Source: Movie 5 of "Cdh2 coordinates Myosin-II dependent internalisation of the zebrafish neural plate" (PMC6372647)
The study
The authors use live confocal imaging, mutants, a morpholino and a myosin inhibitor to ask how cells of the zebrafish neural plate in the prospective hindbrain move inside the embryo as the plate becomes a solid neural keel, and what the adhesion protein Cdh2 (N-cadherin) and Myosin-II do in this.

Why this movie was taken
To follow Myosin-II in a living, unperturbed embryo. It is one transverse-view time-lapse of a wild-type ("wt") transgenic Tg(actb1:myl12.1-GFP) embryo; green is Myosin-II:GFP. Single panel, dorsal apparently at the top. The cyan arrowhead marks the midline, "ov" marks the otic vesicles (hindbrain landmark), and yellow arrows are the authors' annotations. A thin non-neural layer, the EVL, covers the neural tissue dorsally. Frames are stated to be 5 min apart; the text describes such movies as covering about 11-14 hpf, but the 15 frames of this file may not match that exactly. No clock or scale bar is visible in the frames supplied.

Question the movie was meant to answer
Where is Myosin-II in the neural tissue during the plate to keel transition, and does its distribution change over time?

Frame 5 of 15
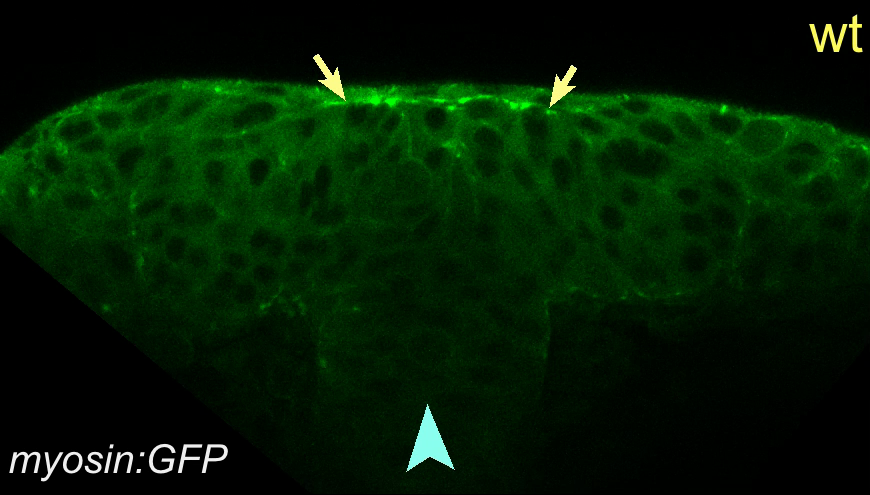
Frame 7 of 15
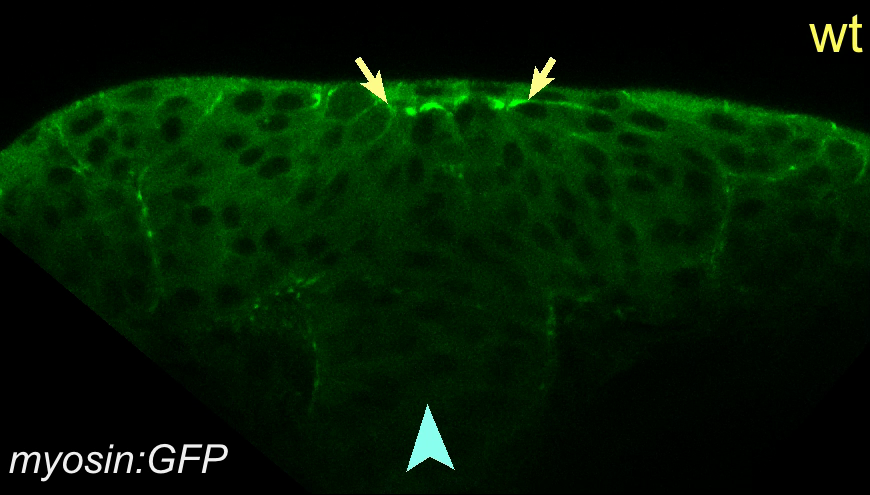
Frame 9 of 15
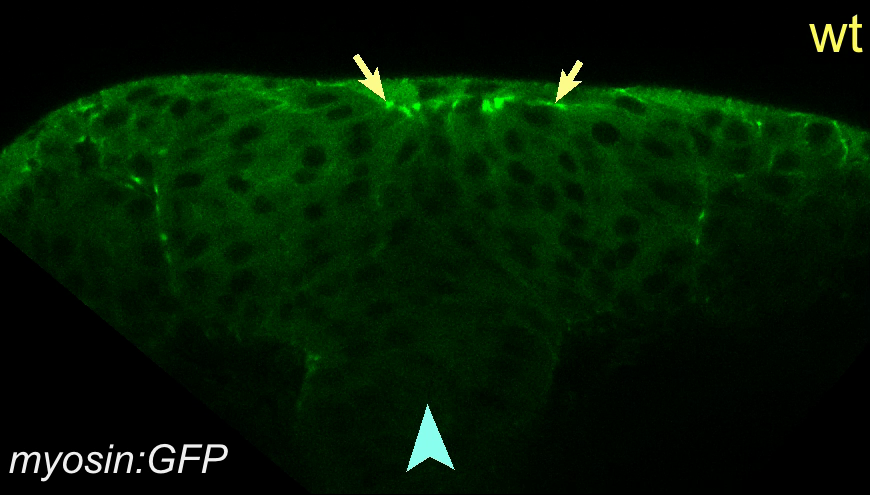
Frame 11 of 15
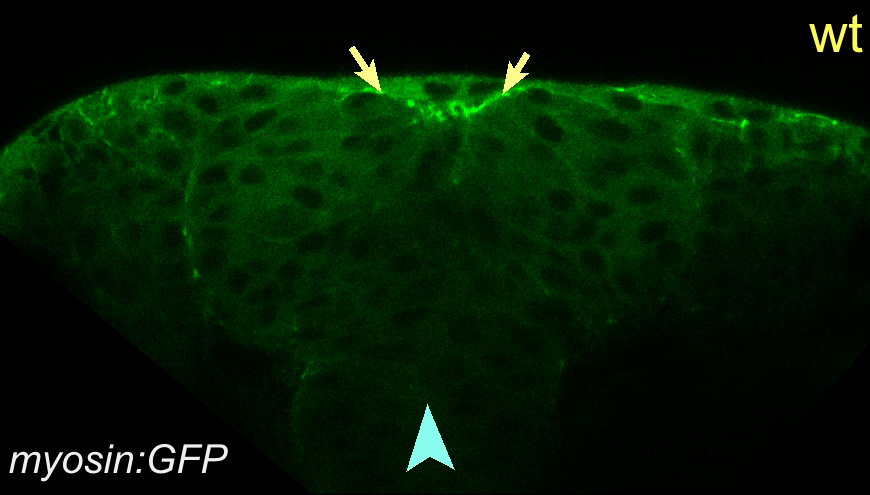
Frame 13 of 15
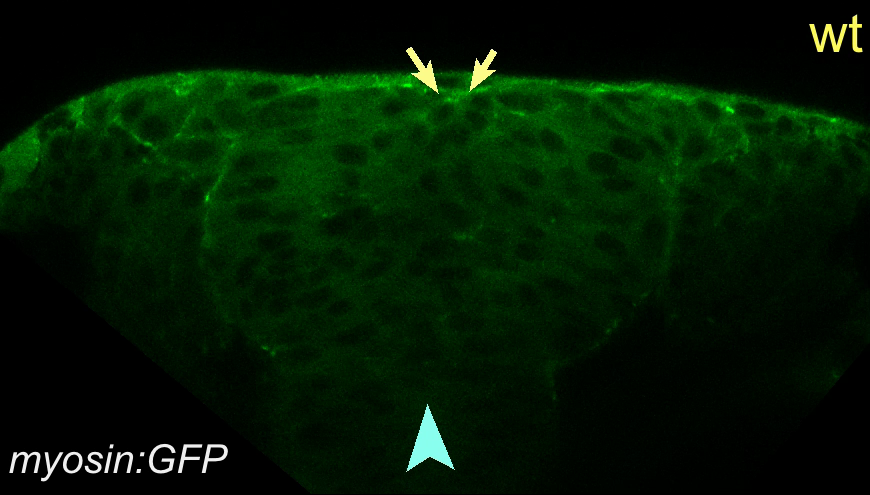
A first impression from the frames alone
Ring-like and curled myosin outlines may be blebs, cup-shaped ends or membrane vesicles, not simply constricted ends. Seen: small curled outlines appear in the clusters in frames 8-9, and ring-like outlines about half a nucleus wide crowd the groove floor in frame 11. By frame 12 they have given way to a few solid foci. Geometry: in a transverse section a flat constricted superficial end should appear edge-on as a short bar. A closed ring needs a tilted surface, a rounded protrusion or an internal membrane body. In other constricting cells, fast surface loss is accompanied by endocytosis and by bulging or folding of excess membrane. Inference: excess superficial membrane may bulge into the groove or be taken in while myosin coats it. My notes read the rings only as narrowed ends.

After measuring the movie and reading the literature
Curled myosin outlines on the neural groove floor
In one live zebrafish embryo, bright myosin patches on the closing neural groove sometimes look like small hooks, and one in one frame is nearly a ring; the movie cannot say whether these are the tips of shrinking cells, blebs, swallowed membrane or chance groupings, though cell tips are the plainest reading.

The first reader saw small rings and curls of myosin on the floor of the closing neural groove and suggested blebs or swallowed membrane. The tests that would decide this, a membrane dye, an en face reslice, an endocytic marker and faster sampling, cannot be run on this movie, so the cause stays untested.

What is seen is modest. In frames 8, 10 and 11 the superficial clusters include hooks and arcs. One of them, in frame 11, is close to a ring: its wall is about twice as bright as its centre in most directions but falls nearly to the centre value ventrally, so it is an inverted U. It is about half a nucleus wide. Its neighbour is a loose group of spots, and the frame 9 clusters are mostly solid. A detector counting bright walls around each point found nine partial enclosures in frames 3-14, two with ten or more of twelve directions and none complete. Complete rings painted into real frames usually scored twelve, and rings with a 60 degree gap scored eleven, as the real one does. Shuffling the bright pixels gave more enclosures, although that comparison favours chance. The claimed change from rings to foci is not supported: foci occur before and among the curls, and the frame 11 arch cannot be followed into neighbouring frames.

The plainest reading is that a superficial cell end need not be flat. In frames 7 and 10, larger bright arches curve over dark cell bodies and are open below, and the two strongest small enclosures also open downward or sideways-down. The paper shows medial surfaces shrinking to small profiles, and en face myosin as puncta and meshwork with gaps, which would give broken curls in section. But the directions do not favour domes overall: only four of nine partial enclosures open ventrally and five open dorsally, three of those beside masked arrowheads. I have therefore lowered the probability to about 55%.

The one other myosin movie, a cdh2 morphant, also has beads and arcs, so curls are not special to a normal groove. The overlying EVL may contribute, since phospho-myosin is reported on its underside in the forebrain. A bleb differs from a dome only in degree. An internal vesicle fits less well because the best outline is open and at the surface. Endocytosis is linked to constriction elsewhere, but not here.

The source paper reports the superficial myosin and the constriction and leaves its fine organisation open. What remains new is one near-closed arch in one frame, so interest is low.

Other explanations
1. Chance grouping of spots plus display smoothing (~20% for the best ring, more for the weaker curls). For: shuffled tiles match or exceed the real counts, and openings point both ways. Against: the null is inflated; the frame 11 arch keeps 11 of 12 sectors up to a 70 grey level cut. 
2. Bleb or rounded protrusion into the groove (~10%). For: the frame 11 arch is convex dorsally at the groove floor. Against: no membrane channel, and 5 min spacing cannot show bleb growth and retraction; it differs from a domed end only in degree. 
3. Two apposed surfaces (EVL underside plus neural surface) enclosing a gap (~10%). For: phospho-myosin is reported on the EVL basal surface in zebrafish forebrain; EVL cells lie directly above. Against: the arch wall is continuous with the right-hand neural flank. 
4. Internal membrane body or endocytic vesicle (~5%). For: endocytosis is implicated in constriction elsewhere. Against: the best outline is open ventrally and lies at the surface; no marker exists to test it.

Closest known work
Nearest: PMC6372647 (opened, source): same tissue and reporter, superficial myosin and shrinking surfaces; ring or curl shapes not discussed. What is left as new is one unexplained near-closed arch in one frame. 
PMC10659374 (opened in passages): zebrafish forebrain, medial-apical myosin patches in constricting midline cells; no bleb or endocytosis reading in the passages returned. 
PMC7846805 (opened in passages): zebrafish forebrain, oscillating apical contractions, apical P-MLC, and P-MLC on the EVL basal surface. 
PMC12005724 (opened in passages): a model in which endocytosis-like loss of apical surface is needed for constriction; no rings, not zebrafish. 
PMC10171865 (opened): mouse ingression by ratcheted constriction; keyword search for blebs, bulges, endocytosis and vesicles gave no match. 
PMC10501449 and PMC4359923 (abstracts only): actomyosin on fused secretory vesicles in other cells, the nearest precedent for a myosin-coated membrane body.

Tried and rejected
Hole-filling detector for closed bright rims: depth at the frame 11 site falls within the background tail. Sector detector with tile-shuffled null and injected-ring control: no excess of rings; the null is biased upward, so it cannot show depletion either. Opening direction as a test for domes: 4 of 9 sites ventral, so not supportive overall. Following rings by template matching: unreliable. Pixel scale is inferred from Fig. 4a only. Literature searches on blebs and endocytosis in constriction returned no zebrafish neural plate report of myosin rings.

